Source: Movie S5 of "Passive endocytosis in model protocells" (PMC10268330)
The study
The authors make giant unilamellar vesicles from oleic acid/oleate, as cell-free models of primitive cells, and test how they respond when membrane area and internal volume are changed by adding oleate micelles (extra membrane material) and a hyperosmotic shock (extra Na-bicine salt, which draws water out).

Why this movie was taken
It is one of several real-time recordings (Movies S3–S8) of vesicles receiving both stimuli. Vesicles had settled on the bottom of an open well; 2 µl of 500 mM Na-bicine plus 25 mM oleate micelles was pipetted into 150 µl of suspension, near the vesicles. Green is HPTS, a water-soluble, membrane-impermeable dye enclosed in the vesicles (1 mM at preparation); the membrane itself is not labelled. Single-panel epifluorescence, 370 frames; no clock is printed, and the frame interval and the frame at which the stimulus arrives are not stated. Printed scale bar 10 µm.

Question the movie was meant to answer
Does the shape or internal appearance of the vesicles change after micelles and salt are added together, how, how fast, and does it differ between vesicles?

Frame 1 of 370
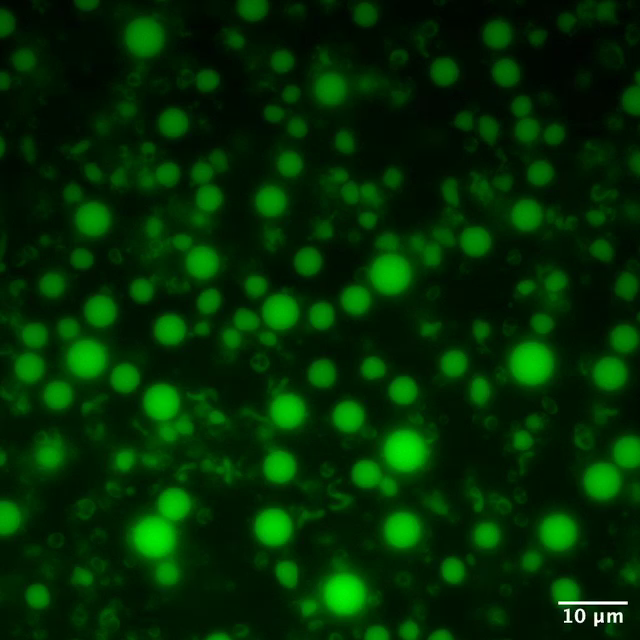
The vesicles are protocell models without any metabolism: each is an oleic acid/oleate bilayer around a watery lumen. Such bilayers hold together near the fatty acid's apparent pKa, where protonated and ionised headgroups hydrogen-bond. In other work, their molecules exchange with the surroundings and flip between leaflets quickly, so oleate micelles can feed area into the membrane, while water crosses far faster than salt or HPTS. The experiment therefore pushes area up and volume down together. A sphere holds the most volume for its area, so the excess membrane must bend, fold, bud or form tubes. Fully mixed, the drop adds only about 7 mM bicine salt, but vesicles near the pipette may briefly meet much more, so responses could differ in timing.

Most larger vesicles, roughly 3–6 µm across, are now round and evenly filled with HPTS, as expected of nearly full spheres with intact membranes and no visible internal compartment. The larger ones are brighter, probably because epifluorescence sums dye through a thicker lumen. Among them lie small elongated, worm-like and ring-like vesicles; the rings probably enclose dye-poor compartments. The population is thus already mixed, and these forms cannot be credited to the stimulus, whose arrival is not marked.

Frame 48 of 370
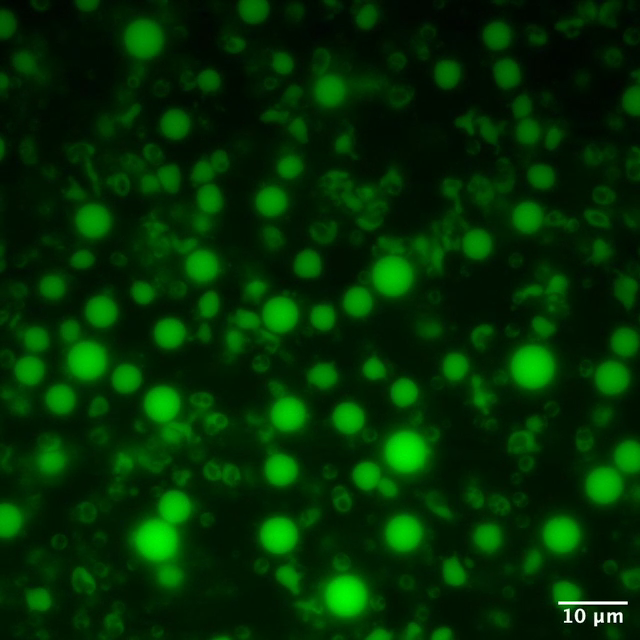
The smaller protocells have begun to deform while the larger ones hold their shape, so the stimulus has probably reached this field. Many vesicles of about 2–3 µm that were round and filled are now angular, pear-shaped or pointed, as expected when membrane area exceeds what the lumen needs. The change builds gradually. Vesicles above about 4 µm remain round with little change in size. Smaller vesicles have more membrane per unit volume, so they should lose a given fraction of their water sooner; that may explain the difference, though they may also have started with slacker membranes.

Several worm-like vesicles broaden into rings or cups, including a branched cluster that becomes two neighbouring rings. They are probably turning from tubes into dimpled discs or inward-folded cups, although discs rotating from edge-on to face-on could contribute. The earlier reading of rings as holding closed compartments should be loosened: a dye-poor centre could equally be a dimple or a cup still open to the medium.

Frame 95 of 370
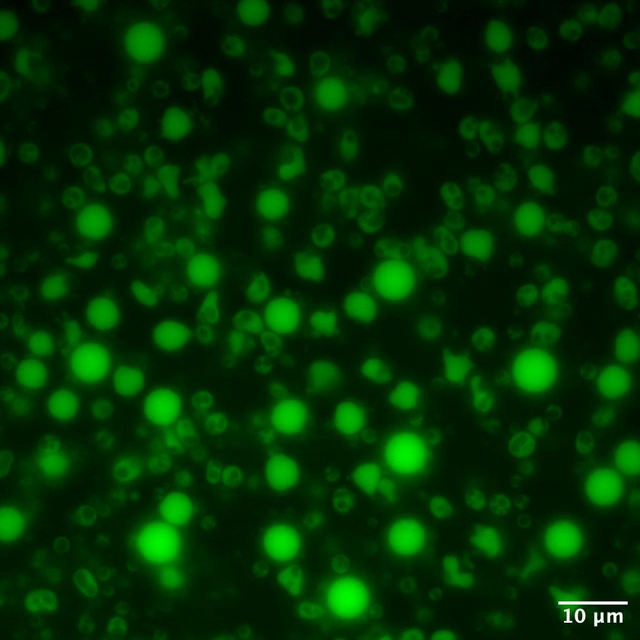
Deformation is now climbing the size scale. Many protocells of about 3–4.5 µm that were round have become lemon-shaped, angular or star-shaped with inward-curving sides, while most of those above about 5 µm stay round. This fits the idea that vesicles with more membrane per unit volume reach excess area first. Size is not the whole story, since some neighbours of about 4 µm remain round; initial slack, lamellarity or local dose may differ.

Smaller vesicles have moved further. Several that were angular or worm-like are now rounder, with a dye-rich rim around one or more dye-poor pockets, so angular shapes look like a transitional stage before the membrane folds inward. One roughly 4 µm protocell grows wider and dimmer, probably flattening into a thinner disc or cup, although dye leakage or defocus could contribute. Large protocells stay bright, arguing against general HPTS leakage. Whether the pockets have sealed off or still open to the medium cannot be told here.

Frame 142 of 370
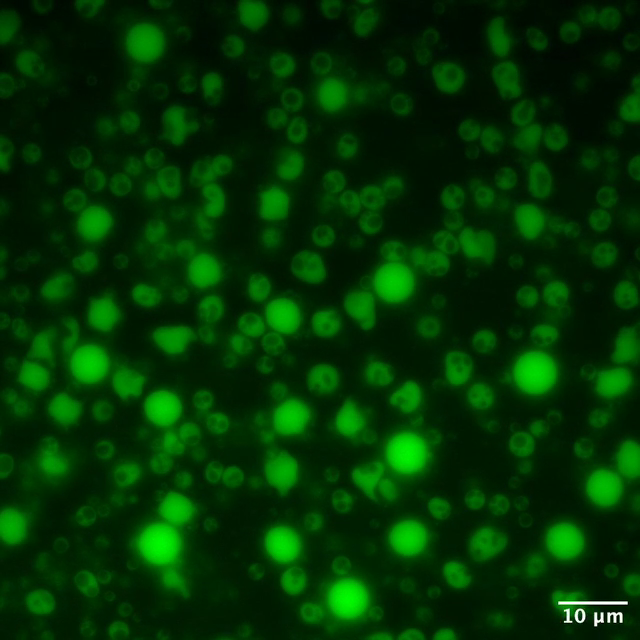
The protocells of about 3.5–4.5 µm are now folding their excess membrane inward. Several that were angular or star-shaped have regained smooth, round or oval outlines, each with one or more dye-poor pockets; a cornered one of roughly 4.5 µm now holds several. This strengthens the view that angular shapes are transitional: once an inward fold takes up the spare area, the outer membrane can round up again. The pockets probably contain dye-free medium. In one vesicle the switch takes only some 10–20 frames, after which the form persists.

The protocell that had widened and dimmed is now smooth and round with two pockets, one of them where its last corner had been. This favours inward folding over leakage or defocus, and places at least one fold at the site of the earlier distortion.

Meanwhile, vesicles of about 4–5 µm that were round are becoming cornered, lobed or drawn into a tip, so the size-ordered sequence continues. Most of the largest, near 6 µm, remain round and bright. Whether the pockets have pinched off as internal vesicles remains unresolved.

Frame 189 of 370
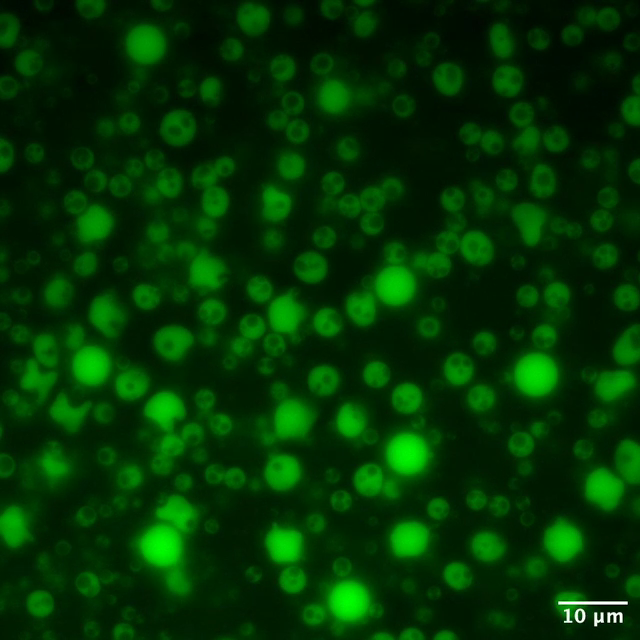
The protocells of about 4–5 µm are now turning inside on themselves, and some show the intermediate step in profile. One roughly 5 µm vesicle that was round opens a notch on one side, which deepens while the rest of its outline stays curved; a cornered neighbour becomes a crescent around a wide-mouthed hollow. These hollows are continuous with the outside, so the membrane is invaginating and drawing in dye-free medium, as in a stomatocyte. That supports the same origin for the enclosed pockets.

Others finish the sequence: star-shaped, tipped and lobed vesicles become smooth and round with one or more pockets, some within about 15–25 frames, another more gradually. Rounding probably accompanies narrowing of the mouth, but sealing cannot be confirmed, since a thin neck or a mouth facing the viewer would look closed. HPTS remains inside, arguing against rupture.

Several vesicles near 5.5 µm are now cornered or pointed, while most of about 6 µm remain round. Smaller pocketed vesicles largely keep their form.

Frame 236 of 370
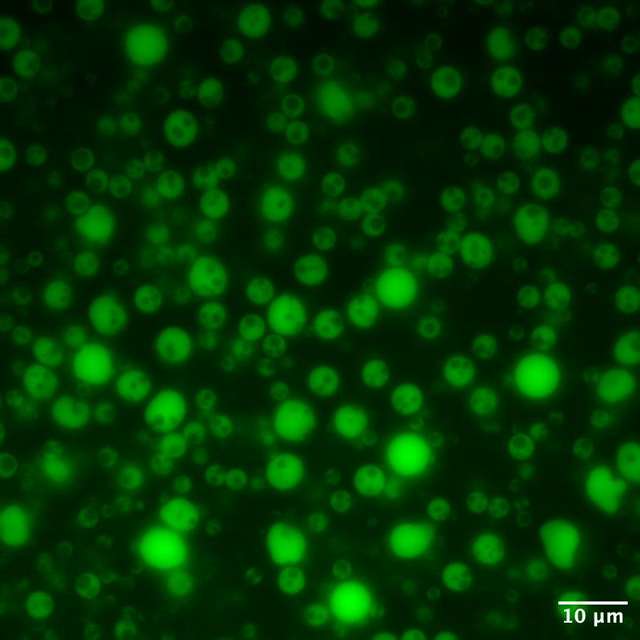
The protocells of about 5–5.5 µm are now completing the inward folding seen earlier in smaller ones. The notched vesicle first shows hollows on either side of a dye-filled projection; its edges then curve around them, and within roughly 15 frames it is nearly round with two pockets near its former opening. This links open invaginations directly to enclosed-looking pockets, and suggests that one vesicle can make several at once. Its crescent-shaped neighbour rounds up too, but its mouth narrows without clearly closing, so rounding does not require sealing.

Star-shaped and lobed vesicles likewise become smooth and pocketed. Bending into a narrow-mouthed pocket probably lets the outer membrane relax, while the pocket stores spare area and holds dye-free medium. Dye stays in the surrounding lumen.

Vesicles near 5.5–6 µm now become pear-shaped or deeply indented, and one of the largest turns slightly oval. Several other large ones remain round, while small pocketed vesicles largely persist.

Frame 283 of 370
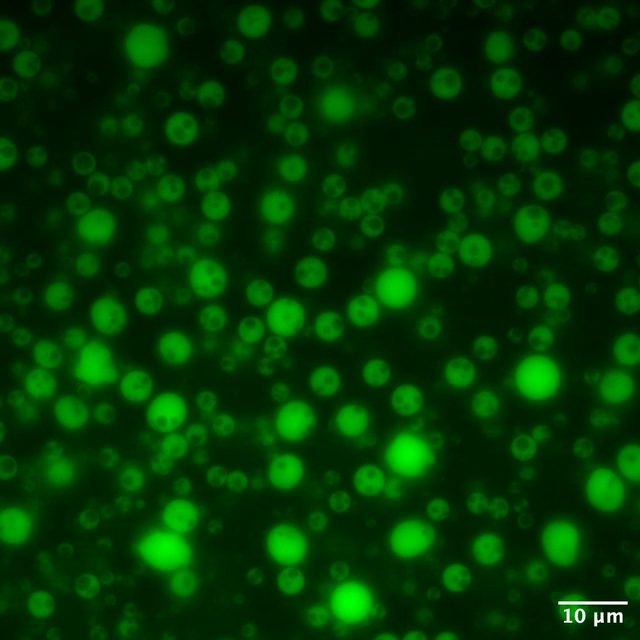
The protocells of about 5.5–6 µm are now folding inward, and one shows directly how an open notch becomes a pocket. The deeply indented vesicle keeps its notch for only about the first 8 frames of the interval; its lips then meet, and within roughly 15 frames it is a smooth oval with a dye-poor pocket where the notch had been. Its pointed neighbour likewise gains a pocket beneath its point as it rounds up. A pear-shaped one shortens gradually without a clear pocket. Dye above and below a pocket can fill in the contrast in a thick lumen, so a missing pocket does not rule out folding, and rounding alone does not prove it.

The crescent-shaped vesicle closes similarly: a dye-containing rim bridges its mouth, leaving an enclosed-looking pocket that then becomes fainter. A narrow neck out of view could still connect it to the medium.

Deformation has reached some of the largest vesicles. One of about 6 µm that was round becomes triangular within about 25 frames, the slightly oval one draws into a tip, and another of about 6 µm puts out a small point near the end. A further round one widens from about 5.8 to 6.1 µm while its centre dims by about 10% without any loss of total HPTS signal, so it is probably flattening rather than leaking. Others of about 6 µm hold their shape, so size sets the timing only loosely. Smaller pocketed vesicles mostly persist and stay dye-filled.

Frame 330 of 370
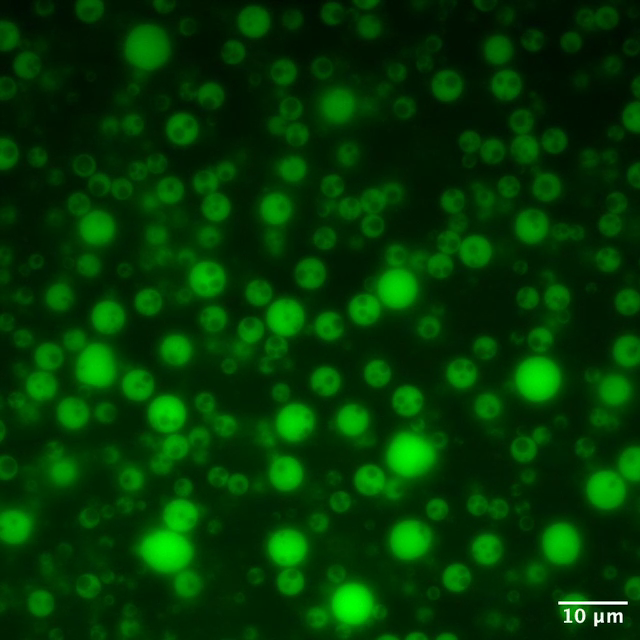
The largest deformed protocells are now relaxing toward smooth outlines, while few if any new vesicles start to deform. The triangular vesicle of about 6 µm keeps its corners for roughly the first third of the interval. A notch then sharpens on one flank and closes over, leaving a small dye-poor pocket just inside the rim as the vesicle becomes oval. This repeats the notch-to-pocket step of smaller vesicles, so inward folding also takes up spare membrane in at least one of the largest.

The tipped vesicles draw their points back only gradually and remain slightly tapered or oval. The pear-shaped one becomes nearly round without a clear pocket; for it, partial reinflation as salt slowly enters, or loss of membrane area, could also restore roundness. The vesicle that had been widening reaches about 6.4 µm and stays broad, with its total HPTS signal kept, which continues to favour flattening over leakage.

The formerly indented vesicle keeps its pocket. In the pointed one the hollow lies close to the surface and broadens, so that only a thin, dim lip separates it from the medium.

A few vesicles of about 6 µm have stayed round throughout, so the drive may be fading as micelles are used up and water flow nears balance. Smaller pocketed vesicles persist and retain HPTS, so their folded state is stable over this recording.

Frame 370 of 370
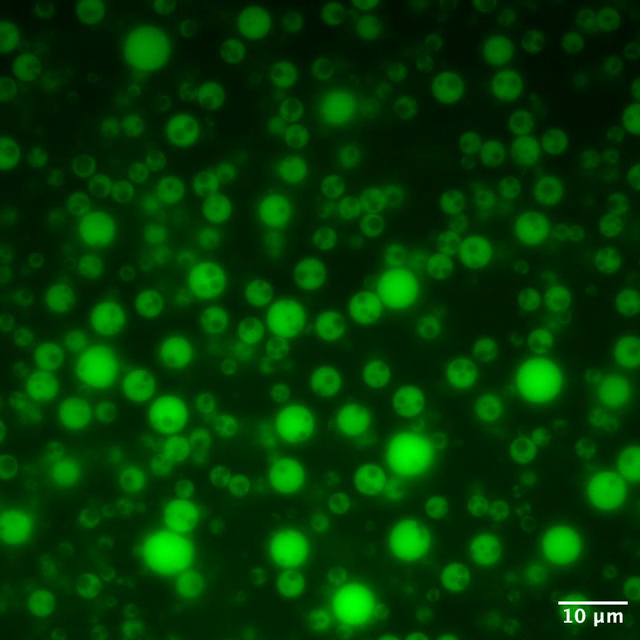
The protocell population has almost settled, with only the last large deformed vesicles still relaxing. The tapered vesicle of about 6 µm loses its remaining point, and as it does so a faint dye-poor pocket appears beneath the flank beside that point, within roughly 10–20 frames. Inward folding therefore probably takes up its spare membrane too. The largest oval vesicle, about 7 µm long, stays oval with no clear pocket, its slight side point somewhat blunted. No round vesicle clearly starts to deform, which fits a fading osmotic and micelle drive.

Pocketed vesicles of many sizes persist, with pockets still darker than the HPTS-filled lumen. Most folds are therefore not visibly reopening, and little dye is entering the pockets, as expected if they hold outside medium behind an intact bilayer. One exception is the formerly pointed vesicle, whose hollow now runs as a slit to the outline, so this one is probably open to the medium. Sealed compartments and hollows with narrow necks may thus coexist; a dye added outside, or a membrane label, could separate them.

Overall, smaller vesicles responded earlier. Those followed individually typically took some 70–120 frames to deform and become round again, with no clear dependence on size, while a few of about 6 µm never visibly deformed.

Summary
These protocells have no metabolism, so their shape follows the balance between membrane area and enclosed water. Micelles can add fatty acid to the bilayer while salt draws water out, leaving more membrane than a sphere needs. At frame 1 most larger vesicles are round and filled with HPTS, although small worm-like and ring-like forms already exist. By frame 48 vesicles of 2–3 µm are deforming, and by frame 95 those of 3–4.5 µm are angular or star-shaped while smaller ones contain dye-poor pockets. Around frame 189 vesicles of 4–5 µm open notches and hollows, showing the membrane bending inward. A notch can close over into a pocket within about 15 frames (frames 236–252). Some vesicles near 6 µm deform by frame 283 and largely relax by frame 370; at least two of these also gain a small pocket. Folding probably stores the extra area around outside medium, while the lumen keeps its dye. A few vesicles of about 6 µm never visibly deform. In other work, decanoic acid vesicles given alkali pass through a similar prolate, oblate, stomatocyte and sphere series (PMC9224789).

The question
The movie answers partly. Shape and internal appearance clearly change: round, filled vesicles become angular or indented, then round again, many with one or more dye-poor pockets (frames 95, 189 and 283). Timing differs between vesicles, with smaller ones generally earlier, though size sets this only loosely. The population takes most of the recording. A vesicle followed on its own typically takes about 40 frames to reach its most distorted shape and about 50 more to round up, although single notches can close in about 15. Rates in seconds and the delay after addition cannot be given, because the frame interval and stimulus arrival are unstated. The movie alone cannot separate the effects of micelles and salt, or show which pockets are sealed; one hollow still appears to reach the surface at frame 370.

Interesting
1. Vesicles that began at about 3.5–4.5 µm end roughly 9% wider, and above background about 5–10% dimmer, yet their total HPTS signal does not fall (compare frames 1 and 370). Uptake of membrane and outside medium could explain this, and large dye loss is unlikely. Confidence is moderate, since flattening, a slowly rising background and pH-sensitive HPTS could contribute, and pockets change how sharp an edge looks. Confocal volumes with a membrane label and a ratiometric HPTS measurement would test it.

2. Size is linked to when a vesicle deforms but not clearly to how long the episode lasts. Smaller vesicles may reach the needed excess area sooner, after which similar membrane relaxation follows. Confidence is moderate, because only about 30 vesicles could be followed cleanly and few were small; timed recordings at graded doses, with micelles or salt alone, could find a threshold.

3. One notched vesicle forms two hollows around a dye-filled projection and ends with two pockets (frames 189–283). Several compartments could thus arise from one folding event. Confidence is fairly high for this vesicle and low for generality. An outside dye added late, with bleaching of single pockets, would test whether they are closed and separate.

